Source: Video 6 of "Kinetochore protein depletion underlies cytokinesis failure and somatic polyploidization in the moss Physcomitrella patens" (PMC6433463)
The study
The authors tag conserved kinetochore proteins to see where they are in living moss cells, and reduce some of them by inducible RNAi to see what they do in cell division. The cells studied are caulonemal apical cells, from the moss's filamentous protonema tissue.

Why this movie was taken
It compares division in a control and three RNAi lines. There are four rows: GH (the control parent line), CENP-A 5'UTR, CENP-X 5'UTR and SKA1 5'UTR (RNAi constructs named by gene and targeted region). RNAi was induced with 5 µM β-estradiol 5–6 days before imaging. Columns: histone H2B-RFP (chromosomes/DNA; magenta in the merge), GFP-tubulin (microtubules; green in the merge) and merged. Live imaging, single focal plane, every 2 min. The printed clock runs from -00:04 to 02:32, apparently hours:minutes; the event set as time zero is not stated. The clips differ in length, and a row is black once its clip has ended. Scale bar 10 µm.

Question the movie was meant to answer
How do the chromosomes and microtubules behave during division in each RNAi line, compared with the control?

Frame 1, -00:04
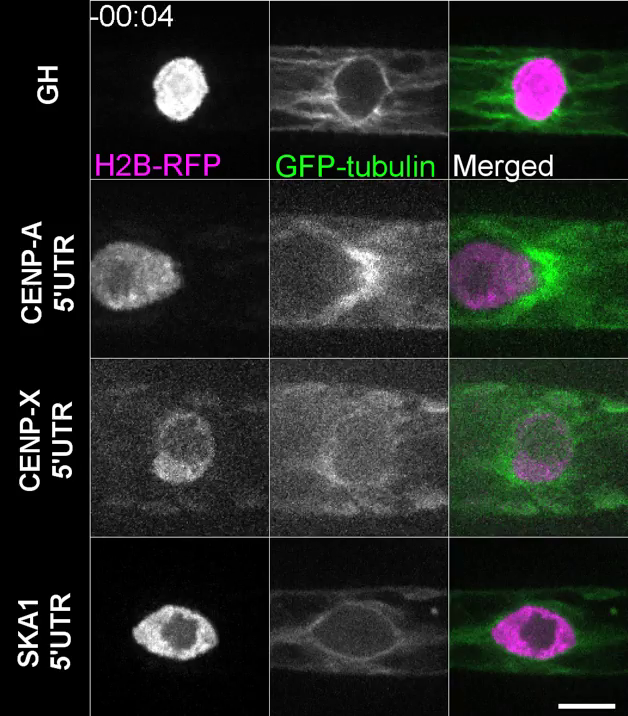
Each cell is a caulonemal tip cell, the stem-like cell that extends the moss filament and divides repeatedly. Its spindle normally assembles without centrosomes: microtubules gather around the nucleus, capture kinetochores once the envelope breaks down, align the chromosomes and separate the sisters. A phragmoplast then builds the new cell plate between the daughter nuclei. From other work, CENP-A is the histone H3 variant that marks centromeres, and SKA1 helps the outer kinetochore hold microtubules. CENP-X is a histone-fold protein that, paired with CENP-S, joins the inner kinetochore in human cells and also works in DNA repair (PMC3938055). In another movie of this study, however, tagged moss CENP-S fills the interphase nucleus but shows no kinetochore dots in mitosis, unlike CENP-A and CENP-C, so a direct kinetochore role for moss CENP-X is uncertain. Depleting each protein tests whether division can still align and share out chromosomes, and whether cytokinesis follows.

All four cells still have a closed nucleus, with H2B-RFP confined inside and GFP-tubulin largely kept out, so they are probably in late G2 or prophase. Control microtubules run along the cell and wrap the nucleus. In the CENP-A line they converge on the nucleus's tapered end, and the SKA1 nucleus is tapered at both ends within a fainter cage, perhaps early polarity or pulling by microtubules. The CENP-X nucleus has chromatin around a large H2B-poor region, probably the nucleolus, which is also evident in SKA1. Its signals are weak, so its microtubules are hard to judge. No RNAi defect can be called yet.

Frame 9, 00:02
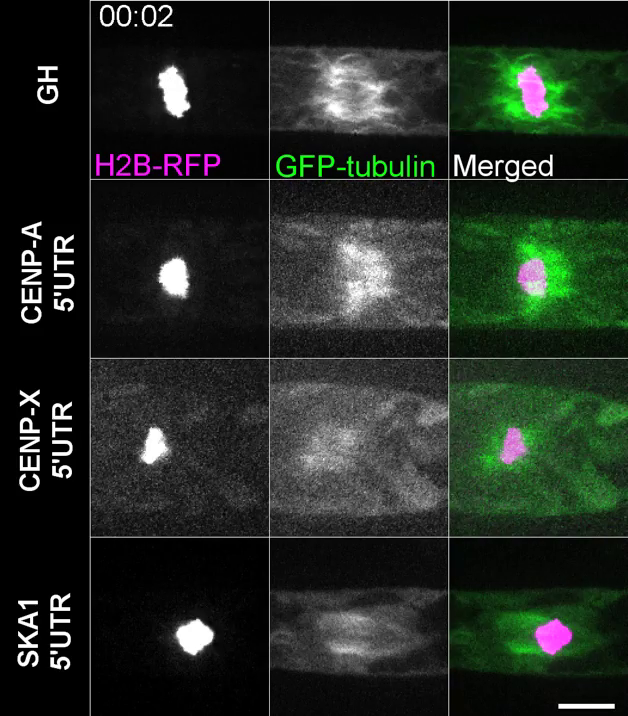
All four cells enter mitosis: the nuclear envelope breaks down around 00:00, so that is probably time zero. H2B-RFP collapses from a filled nucleus into compact chromosomes, and GFP-tubulin moves into the former nuclear space. This fits the earlier prophase reading.

The control forms a bipolar spindle by 00:02, with its chromosomes already gathered into a band across it. Such rapid congression probably reflects prompt kinetochore capture plus pushing on chromosome arms. The SKA1 cell first shows separate, condensed chromosomes around the nuclear space, then pulls them into a mass lying to one side of its brightest spindle bundles. In the CENP-A cell, the chromosomes cluster where the microtubules had converged, and sit on one side of a broad array without clear poles. The CENP-X chromosomes form a small, irregular clump in a diffuse array.

Chromosome gathering therefore does not fail outright in any line. The off-centre masses could be weak attachment, or just early prometaphase in a single focal plane.

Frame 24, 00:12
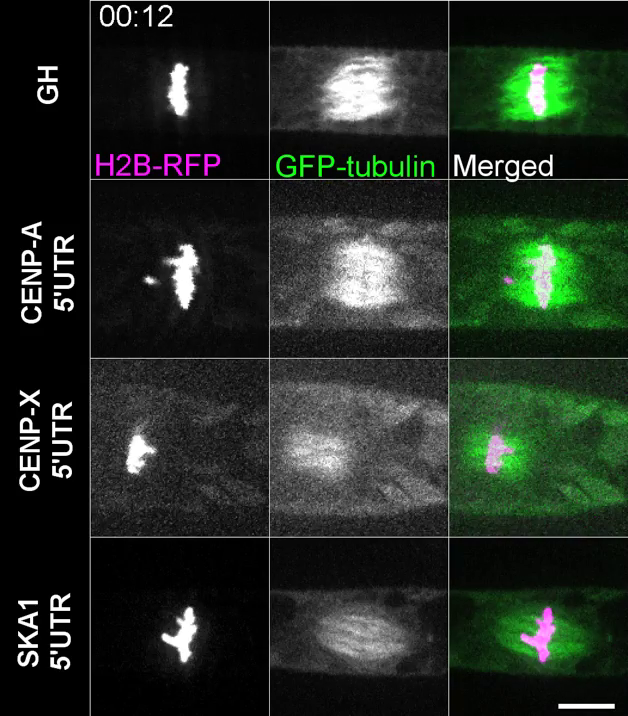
All four cells now build a bipolar spindle and congress their chromosomes, but only the control reaches a clean metaphase. Control microtubules bundle into a dense parallel array, and the arms that projected from its plate until about 00:08 are drawn in, leaving a thin, straight band by 00:12.

The CENP-A and SKA1 masses move to mid-spindle, so their earlier off-centre positions were mostly early prometaphase. The CENP-A cell's diffuse array also gains clear fibres, but a small chromatin piece separates around 00:08 and stays near one pole, while other chromosomes project from the plate. That piece is probably a chromosome with no attachment or only one-sided attachment.

SKA1 chromosomes form a good plate by 00:08, then extend arms or whole chromosomes poleward. CENP-X chromosomes do something similar after 00:06–00:08. This hints that alignment is achieved but poorly held, perhaps through unstable kinetochore–microtubule attachments, although chromosomes moving into the single focal plane could contribute. No cell has entered anaphase.

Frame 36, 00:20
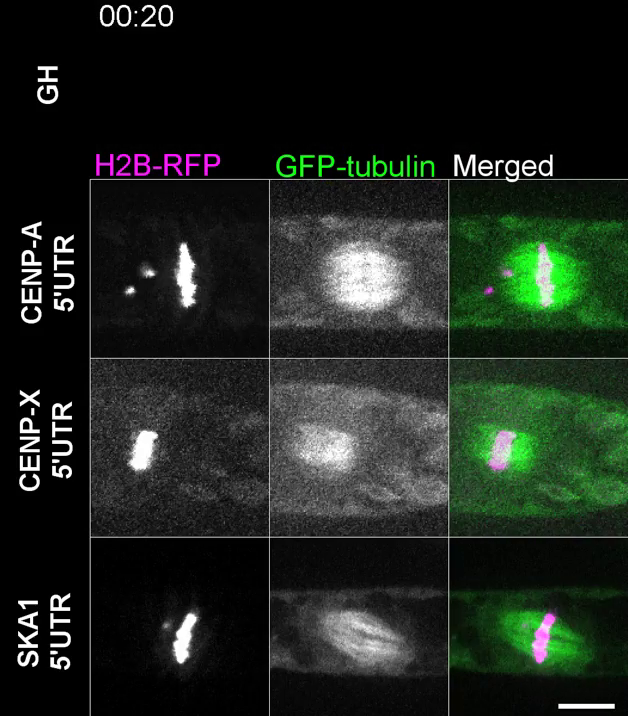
The control cell satisfies its mitotic requirements and enters anaphase between 00:14 and 00:16, whereas all three RNAi cells remain in metaphase at 00:20. Control sisters part in near synchrony, then move from roughly 3–4 to 11 µm apart in two minutes. Dense microtubules fill the space between them, the likely scaffold for a phragmoplast, but the clip ends before cytokinesis.

The CENP-A cell has a thin, straight plate, yet another chromosome or fragment leaves it at about 00:14 and moves poleward. By 00:20 two bodies lie off the plate, one beyond the bright spindle. Too little centromeric CENP-A probably leaves some kinetochores unable to hold bipolar attachments.

CENP-X and SKA1 plates draw their projections back in, so the earlier poor alignment was partly reversible. SKA1 still has faint chromatin off the plate from 00:16, perhaps partly out of focus. The spindle checkpoint is probably delaying these cells, although ordinary variation in timing cannot be excluded.

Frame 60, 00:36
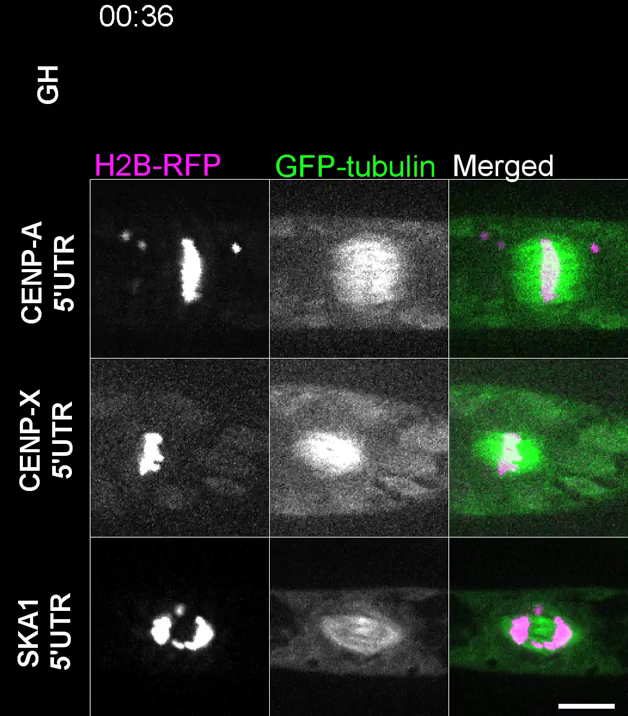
The SKA1 cell satisfies or escapes its checkpoint and enters anaphase between 00:32 and 00:34, about twice as late as the control. Its off-plate chromosome brightens at 00:22 and draws back to the plate by 00:26, and the plate is straight by 00:28, so alignment was recovered. At 00:34 the sisters part in near synchrony as two parallel bands about 2.5 µm apart, so the start of anaphase looks orderly. Segregation then falters: the two masses are only about 6 µm apart at 00:36, a gain of roughly half the control's in two minutes, while chromatin trails from one back toward the midzone and a separate body lags at the spindle's edge. Merotelic attachments, which can escape the checkpoint, or weak coupling to shortening microtubules could explain this.

The CENP-A cell stays in metaphase, probably held by unattached kinetochores. Stray chromosomes now lie beyond both ends of its spindle, two on one side and one on the other, while its main plate holds and the spindle becomes blunter.

The CENP-X cell has not separated its sisters either. Its spindle tilts, then looks brighter and more compact, while the plate turns ragged again, suggesting that alignment remains unstable.

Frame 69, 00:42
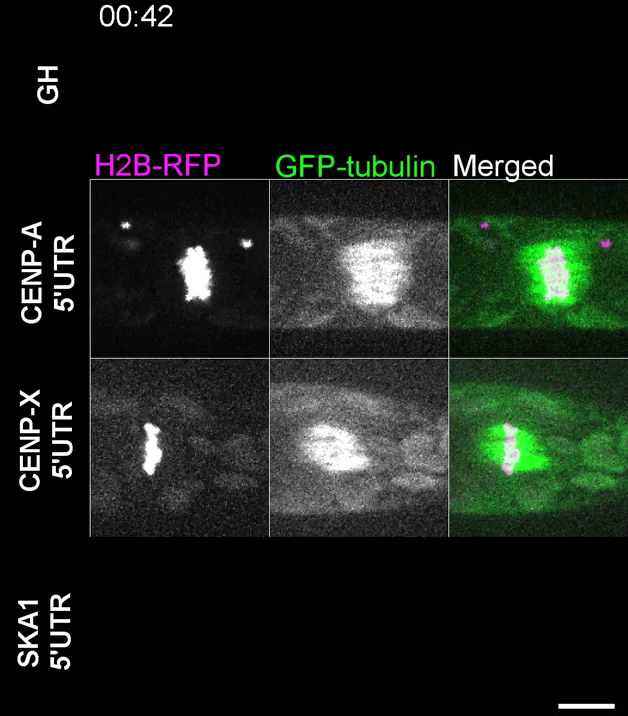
The SKA1 cell completes chromosome separation and turns to cytokinesis before its clip ends. Its main masses move from roughly 7 to 12 µm apart by 00:40, while microtubules leave the spindle's outer arcs and gather into short, parallel midzone bundles, an early phragmoplast. Chromatin still lags on both sides of the midzone at 00:38, then mostly joins the same daughter mass as a small protrusion. The laggards are therefore slow rather than abandoned, though if they include the other daughter's sisters, the division was unequal; H2B alone cannot show this.

The CENP-A plate, thin until 00:38, is thicker, shorter and rough-edged by 00:42, and the spindle shows coarser bundles. Sisters may be starting to part, or alignment may be loosening; no gap is visible yet. Chromosomes beyond the spindle remain uncaptured, although one fades, probably out of focus.

The CENP-X cell again tidies its ragged plate into a narrow band within a skewed spindle, but stays in metaphase, consistent with a prolonged checkpoint delay.

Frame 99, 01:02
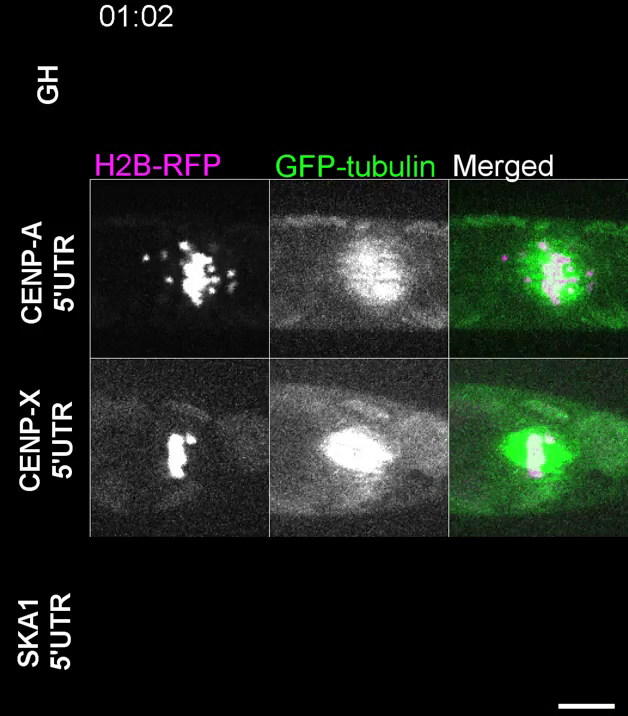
The CENP-A cell's metaphase plate loosens and sheds chromosomes without entering anaphase. Its central band swells from about 4 µm thick at 00:38 to about 6 µm at 00:46–00:48, then tightens to about 4.5 µm by 00:54, so the loosening at 00:42 was not the start of sister separation. Chromatin bodies leave toward both poles from about 00:48, and by 01:02 roughly ten surround a ragged core, with no two opposing masses. The core still lies across the spindle as a band and keeps most of the visible chromatin, so the plate is damaged rather than lost. Its spindle persists but becomes rounder, with less distinct poles. Weak centromeres may be letting go of microtubules under sustained tension. Cohesion fatigue fits as well: in human cells held in metaphase, single chromatids escape while sisters at the equator stay paired (PMC3149067). H2B cannot tell single chromatids from whole chromosomes. The far stray that had faded is bright again by 00:44, supporting a focus effect, but most far strays are no longer visible by 01:02, either recaptured or out of plane.

The CENP-X cell still holds a compact plate within a dense spindle that tilts and shifts several micrometres along the cell. One chromosome protrudes from the plate's edge at 00:54, and a similar body juts poleward at 01:02. About an hour after envelope breakdown, the checkpoint is probably still active in both cells.

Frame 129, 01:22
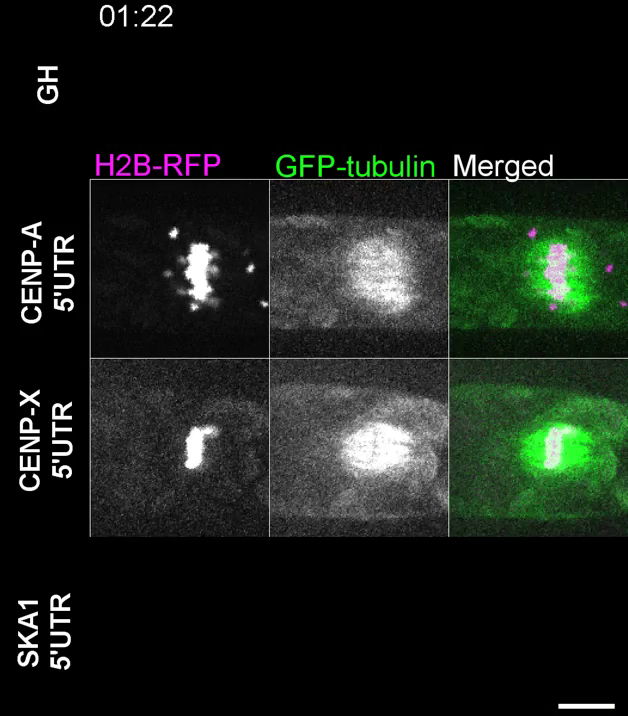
The CENP-A cell keeps its central plate while chromosomes around it come and go. The core stays a band about 9–11 µm long and 4–5 µm thick from 01:02 to 01:22, so it is neither collapsing nor being rebuilt. Only about three detached bodies remain in view at 01:08, the others having rejoined the plate or left the focal plane. An arm reaches poleward at 01:10, bodies gather on both sides of the plate by 01:20, and at 01:22 the plate is long and fuzzy-edged. Kinetochores that repeatedly lose and recapture microtubules would behave like this, but cohesion fatigue remains just as possible, because freed single chromatids can scatter around a lasting core. A few strays still lie well outside the spindle, probably with centromeres too weak for capture. The spindle stays broad and barrel-shaped, with blunt poles.

The CENP-X cell shows milder cycles: a poleward arm at 01:04 is drawn in while a body bulges from the plate's other end toward the opposite pole at 01:06–01:10. The plate bends and roughens on that side at 01:12, narrows by 01:18, then extends an arm again. Its spindle stays bipolar, with distinct fibres, while shifting a few micrometres. The attachments therefore seem able to form but not to hold. Neither cell enters anaphase, so checkpoint arrest probably continues beyond 80 minutes.

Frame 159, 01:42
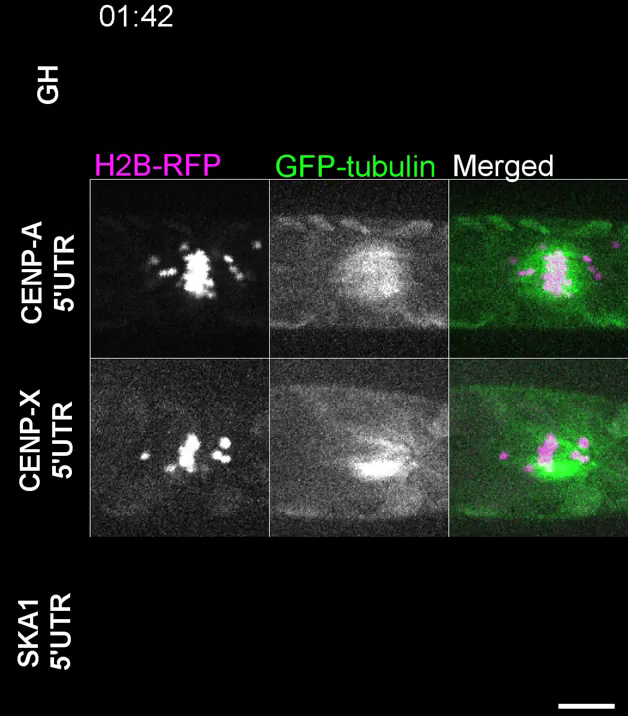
The CENP-X cell now loses chromosomes from its plate outright, not just as arms that are drawn back in. Its plate is compact at 01:28, but a body appears at its edge at 01:32, one lies clear of it by 01:34, and by 01:42 a cluster sits about 6–7 µm toward one pole, with another body about 7.5 µm the opposite way. The spindle, evenly filled until about 01:34, shortens and becomes lopsided: dense microtubules lie along one flank, leaving much of the plate beside them. Lost kinetochore fibres could cause this, though tilting out of the focal plane is possible.

The CENP-A cell draws in its plate's fuzzy edges by 01:24, then sheds chromosomes again, first mainly toward one pole at 01:32, then toward both from about 01:38. This time the central core starts to shrink, losing roughly a fifth of its area between 01:30 and 01:42, and the spindle turns rounder and slightly dimmer, with less distinct fibres. Repeated detachment or spreading cohesion loss could explain this in both cells, and H2B does not separate them. Neither forms two opposing masses, so anaphase remains blocked, probably by the checkpoint.

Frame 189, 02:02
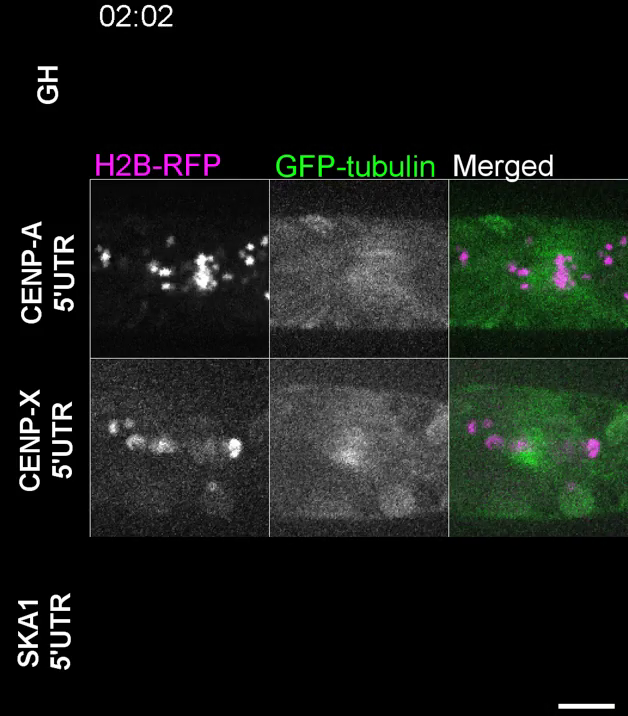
The CENP-X cell appears to leave mitosis without an orderly anaphase. Its remaining plate roughens at 01:48 and is dispersed by 01:52. By 01:54 most visible chromatin is strung out on one side of a short, dense microtubule mass, with two main bodies on the other. That mass resembles an early phragmoplast, because its long axis turns from along the cell at 01:46 to obliquely across it by 01:52. It then narrows from about 9 to 6 µm across by 02:00 and dims by 02:02, whereas control phragmoplasts in another movie of this study widen from about 9 to 15 µm in under 20 minutes. The chromatin bodies become rounder and mostly fainter, suggesting decondensation into separate small nuclei. Checkpoint slippage could explain this, as could late checkpoint satisfaction with poor attachments; focus also affects brightness.

The CENP-A cell loses its spindle abruptly. Tubulin over the chromosomes declines slowly until 01:54, then falls from about 2.8 to 1.9 times the cytoplasmic level by 01:58, leaving only faint fibres by 02:02. The chromatin core roughly halves over the same minutes as bodies pass to both sides, and condensed chromosomes reach both ends of the view, at least 30 µm apart. Failing attachments alone should not dissolve a spindle, so this cell has probably begun to leave mitosis too, by slippage, as scattered human cells eventually do (PMC3149067). Its chromosomes have not clearly decondensed, so exit remains unproven.

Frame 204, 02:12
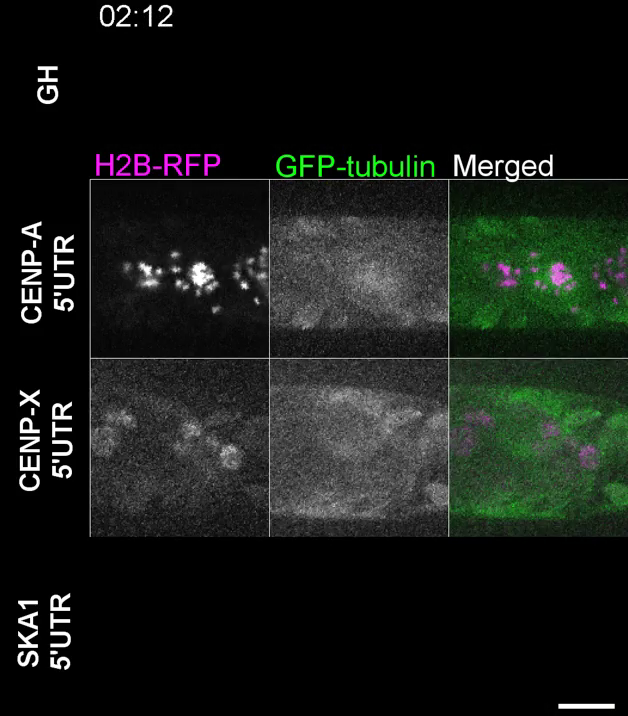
The CENP-X cell now completes its abnormal mitotic exit. Its scattered chromatin swells into dim, rounded bodies, several of them hollow or ring-like by 02:06–02:12, as expected if chromosomes decondense and re-form envelopes separately into micronuclei rather than two daughter nuclei. The central microtubule mass stays compact until 02:08, thins to a short oblique streak at 02:10 and is gone by 02:12, never widening toward the cell sides. If it was a phragmoplast, cytokinesis probably failed, either because chromatin lingered in the midzone or because no well-placed daughter nuclei organised it; a cell plate outside this plane cannot be excluded. Tubulin signal instead strengthens near the cell edge, perhaps interphase microtubules returning.

The CENP-A cell keeps its chromosomes bright and condensed more than two hours after envelope breakdown, but it no longer has a spindle to hold an arrest: only a faint tubulin haze surrounds the rounder core. Its outlying chromosomes gather into loose groups roughly 9–11 µm to either side. These groups have comparable visible shares and together hold about half of the chromatin, one of them running out of view. The core is still undivided, so this is not a normal anaphase, but a slow and disordered exit now fits better than continued arrest.

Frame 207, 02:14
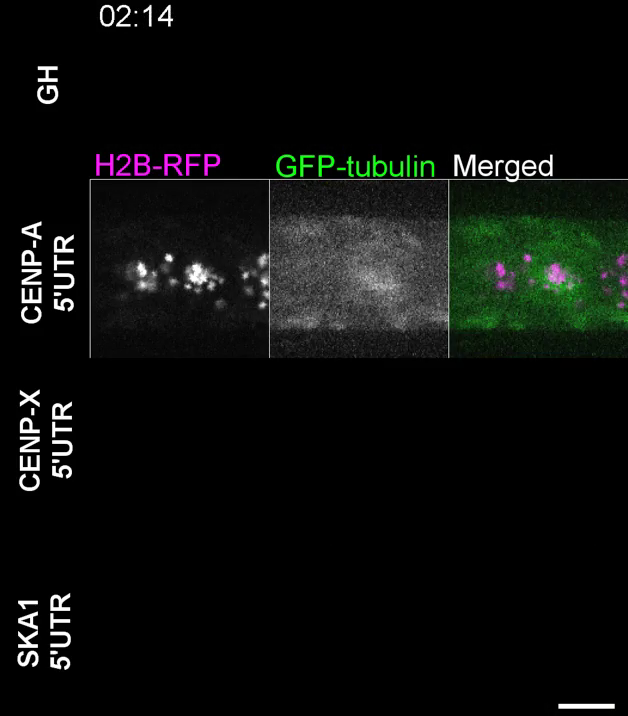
The CENP-A cell, now the only one still being followed, has not cleared its central chromosomes. The core keeps a little under half of the visible chromatin, between two side groups with roughly equal visible shares, one of them partly out of view. The outlying chromosomes shift only slightly, and one group draws into two main bodies, so little directed movement shows over these two minutes.

Tubulin around the core changes a little: the haze becomes a slightly brighter, oblique patch across the core and along one flank. Microtubules may be regathering there, either as a remnant spindle or as the first sign of a phragmoplast-like array, but one frame this faint cannot decide. Some chromosomes look softer and rounder, which could be early decondensation or a focus shift. Most remain bright and compact. With the spindle reduced to haze for about a quarter of an hour and microtubules now gathering between chromatin groups, a disordered mitotic exit is more likely than lasting arrest.

The CENP-X clip ended without showing a cell plate, so its cytokinesis failure remains probable, not proven.

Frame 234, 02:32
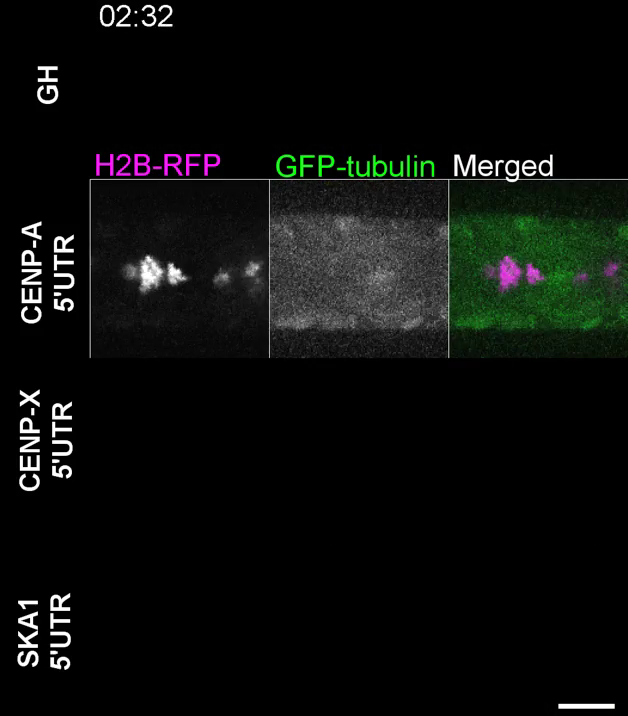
The CENP-A cell finally clears its central chromosome core, in what is probably the end of a disordered mitotic exit. The core loosens at 02:16, is a string of bodies by 02:18, and its pieces pass both ways along the cell, still strung across the middle at 02:26. The central share of visible chromatin falls from nearly half at 02:14 to about a quarter by 02:26. Because the side groups already held about half, this continues a slow redistribution rather than a sudden parting of sisters. By 02:32 the pieces leave a gap of several micrometres, far slower than the control's two-minute separation.

Tubulin brightens between the parting pieces, peaking around 02:20–02:22, then fades to a small patch in the gap. It resembles a weak spindle midzone or early phragmoplast, but it stays about 5 µm across in a cell roughly 20 µm wide, and no cell plate is evident. In another movie of this study, a CENP-A-depleted cell that fails cytokinesis keeps a similar compact array that never widens, so failure is probable here too.

Chromosomes clump into a large mass with a neighbouring cluster on one side and two dimmer, smaller groups on the other. The shares look unequal, though focus and the cropped view may hide chromatin. Checkpoint slippage or late satisfaction could trigger this exit; too few functional centromeres would explain the poor sharing. Chromatin remains condensed, so re-formation of nuclei is not shown.

